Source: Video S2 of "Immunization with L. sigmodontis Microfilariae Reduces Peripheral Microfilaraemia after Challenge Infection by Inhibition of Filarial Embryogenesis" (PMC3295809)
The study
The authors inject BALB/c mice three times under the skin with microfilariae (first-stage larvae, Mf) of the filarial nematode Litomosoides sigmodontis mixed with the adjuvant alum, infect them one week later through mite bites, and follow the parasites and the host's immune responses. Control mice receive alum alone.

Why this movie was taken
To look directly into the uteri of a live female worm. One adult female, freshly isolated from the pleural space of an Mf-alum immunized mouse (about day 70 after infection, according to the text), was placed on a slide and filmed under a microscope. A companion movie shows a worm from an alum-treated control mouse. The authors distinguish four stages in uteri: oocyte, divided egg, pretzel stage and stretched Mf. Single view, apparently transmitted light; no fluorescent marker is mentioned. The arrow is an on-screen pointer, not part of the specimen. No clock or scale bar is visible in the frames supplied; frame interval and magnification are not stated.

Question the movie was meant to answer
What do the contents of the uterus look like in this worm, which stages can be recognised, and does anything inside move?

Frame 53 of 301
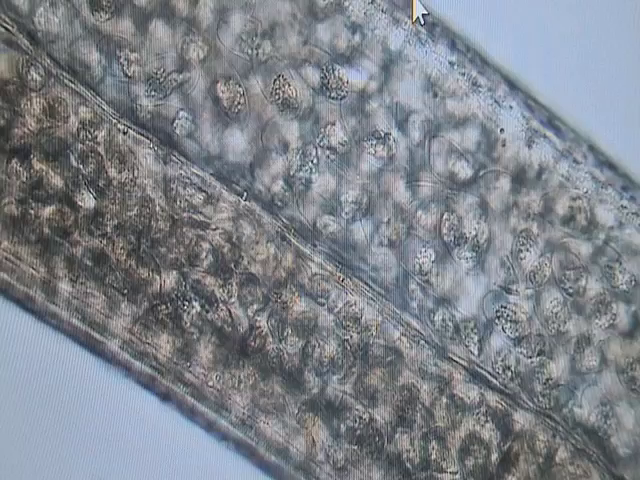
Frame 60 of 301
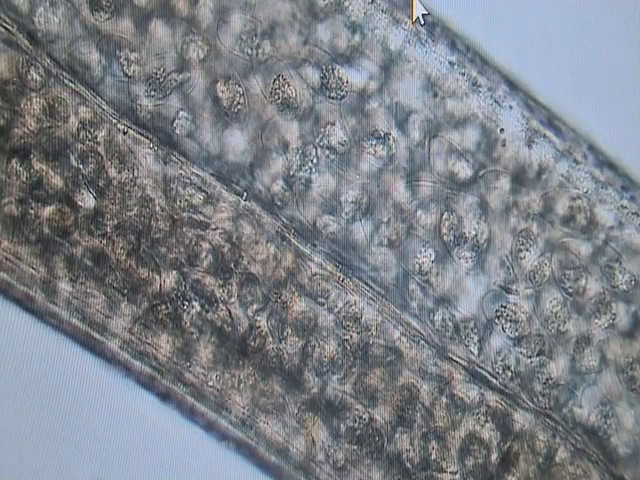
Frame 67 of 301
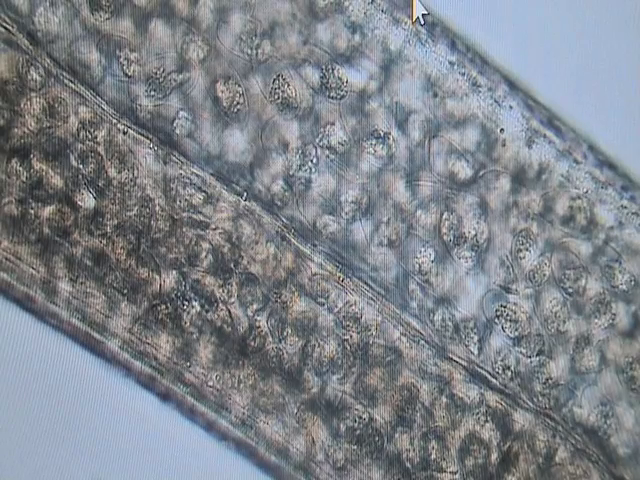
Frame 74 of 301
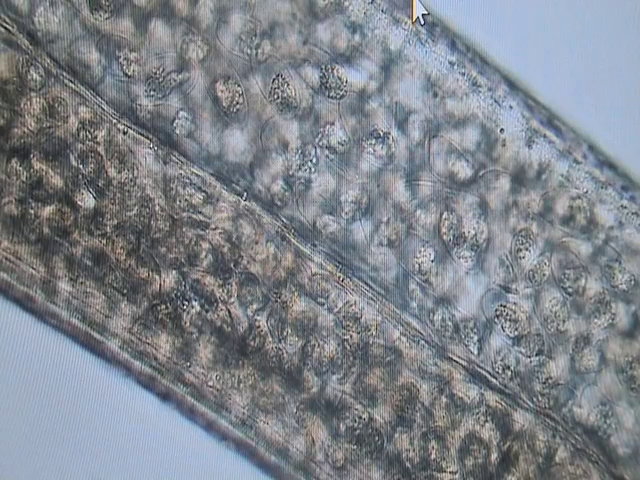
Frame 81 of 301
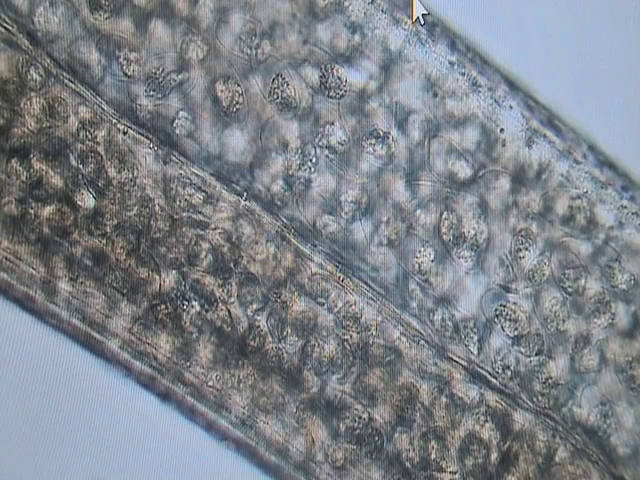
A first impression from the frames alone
Uterine contents flow slowly along a resting tube, fastest in mid-tube and almost still at the walls. Seen: eggs in the clearer branch shift along the worm by roughly a fifth to a third of an egg length. The granules and short refractile rod on the partition, the dark grains in the pale strip under the body wall and the worm's edge all stay in place. Displacement falls toward the walls, so a stage shift would not produce it. Known: soft material driven through a tube shows this kind of profile, and filarial uteri have a contractile wall. Inference: an axial pressure difference moves the contents although no squeeze is visible. It could come from weak uterine tone, coverslip pressure, or leakage from a damaged end. The background asks whether anything moves, and this is the main biological motion found, unlike larval wriggling.

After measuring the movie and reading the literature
Eggs creep through a resting worm's uterus
In one live parasitic worm lying still on a slide, the eggs in both uterine tubes creep slowly the same way along the body while the walls stay put; what pushes them was not tested.

What is untested comes first: the movie shows motion but not its cause. One worm and one field were filmed, both ends are out of view, and no frame rate, scale or mounting detail is available.

The first reader's observation holds. Of 122 texture peaks picked without choosing by eye, 89 could be followed, all consistently forwards and backwards. In the tube cores, 55 of 57 moved more than 1 px toward the upper left, along the worm: 22 of 22 in the clear branch and 33 of 35 in the dark one. None of 12 partition or outer-wall features did, and nothing moved more than 1 px the other way. Chosen in-focus eggs advanced about a quarter of an egg length. Drift cannot produce this, and constant wall sharpness argues against refocusing.

The profile is less certain. The clear branch is fastest inside, but sharply focused eggs also move about twice as far as blurred ones, so depth and width are mixed. Strips across the dark branch give a plateau flatter than a parabola, yet single features there range from 0.4 to 7.6 px. 'Fastest in mid-tube' fits the clear branch better than the dark.

Creep never reversed in 60 four-frame steps. It slowed by about a tenth in the second half, in 48 of 52 features. Both branches speed up and slow down together every 13.3 frames (r = 0.87), which overturned my earlier reading. Similar periods in tissue-free parts of the control movie suggest file timing or compression, but the main movie's background does not show it clearly, so real pulsing is not excluded.

A pressure difference along the worm is the simplest cause (inference). The slowdown weakly favours relaxation after mounting; a leak, body turgor or uterine tone remain open, and 'toward the vulva' cannot be claimed. The control worm showed no net creep (3 of 70 features above 2 px, no common direction), but at another region and stage, so nothing follows about immunization.

The paper uses this video for divided eggs and does not mention flow in the text read; Figures 3, 4, S1, S4 and S5 plot no motion. The nearest paper opened, on C. elegans, holds that internal pressure powers egg release (PMC12633729). What is left as new is a measured creep in one filarial female: real, but modest and possibly a preparation effect. Intact females of known orientation and frame rate, filmed with and without coverslip and paralytic, would decide.

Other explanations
1. Stage drift, camera motion or whole-worm sliding: excluded in this field, 0/12 wall and partition features move >1 px while 55/57 core features do. <0.01.

2. Focus drift/parallax: wall marks keep constant sharpness, and no feature moves the opposite way (0/89). Against me: one egg lost sharpness (243 to 133) and speed depends on focus in the clear branch, so depth affects the profile though not the existence of motion. 0.02.

3. Compression: cannot carry 9-px displacement with preserved texture and forward-backward agreement in 89/89, but it probably produces the 13.3-frame unevenness. As a full explanation <0.01.

4. Rhythmic uterine contraction: no reversal in 60/60 steps and no visible narrowing, but the 13.3-frame modulation common to both branches (r = 0.87) leaves a fast pulsing drive not excluded. 0.12.

5. Body-wall or uterine contraction outside the field: would look the same; untested, included under pressure sources.

6. Active crawling of embryos: unlikely, early egg stages move together and keep their form. 0.01.

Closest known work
Nearest opened: PMC12633729 (passages). In C. elegans a high-inside hydrostatic pressure gradient powers egg release. Same: internal pressure moves eggs in a nematode uterus. Differs: release through an open vulva, in a free-living worm, tested by osmolarity; here slow creep inside filarial uteri, cause untested. Left as new: only the measured creep and its wall lag in one L. sigmodontis female.

PMC4095040 (opened): GluCl gene expression in B. malayi uterine wall and nearby body-wall muscle; no motion. PMC4986938, PMC3998936 and PMC4642636, opened by passages: ivermectin or tissue expression in filariae; no transport measurement in what I read. PMC11386954 (not opened, abstract opening): mechanical force of uterine occupation in C. elegans.

Ten title/abstract searches returned no measured intrauterine flow in a filaria; older physiology is poorly covered.

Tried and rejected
My own earlier claim of unrelated speed fluctuations in the two branches: rejected (r = 0.87 at 4-frame steps, 0.81 at 8, 0.72 at 12). 'No pulses': narrowed to no reversal, because of the 13.3-frame modulation. Small wall shifts also correlate with contents (r 0.3 at 4 frames, 0.7 at 12), so part of the fluctuation is shared by the whole image. 'Skipped frames at 141-153': not established; it is one part of that general unevenness. 'Steady': narrowed to one direction with about 10% slowing. Plug flow in the dark branch: reduced to partly supported. Tube filling from the faster lower-right eggs (-8.2 against -3.4 px): not claimed, since focus depth changes speed. Physical speed: not computed, no scale or frame rate. Automatic partition tracing jumped at several places.

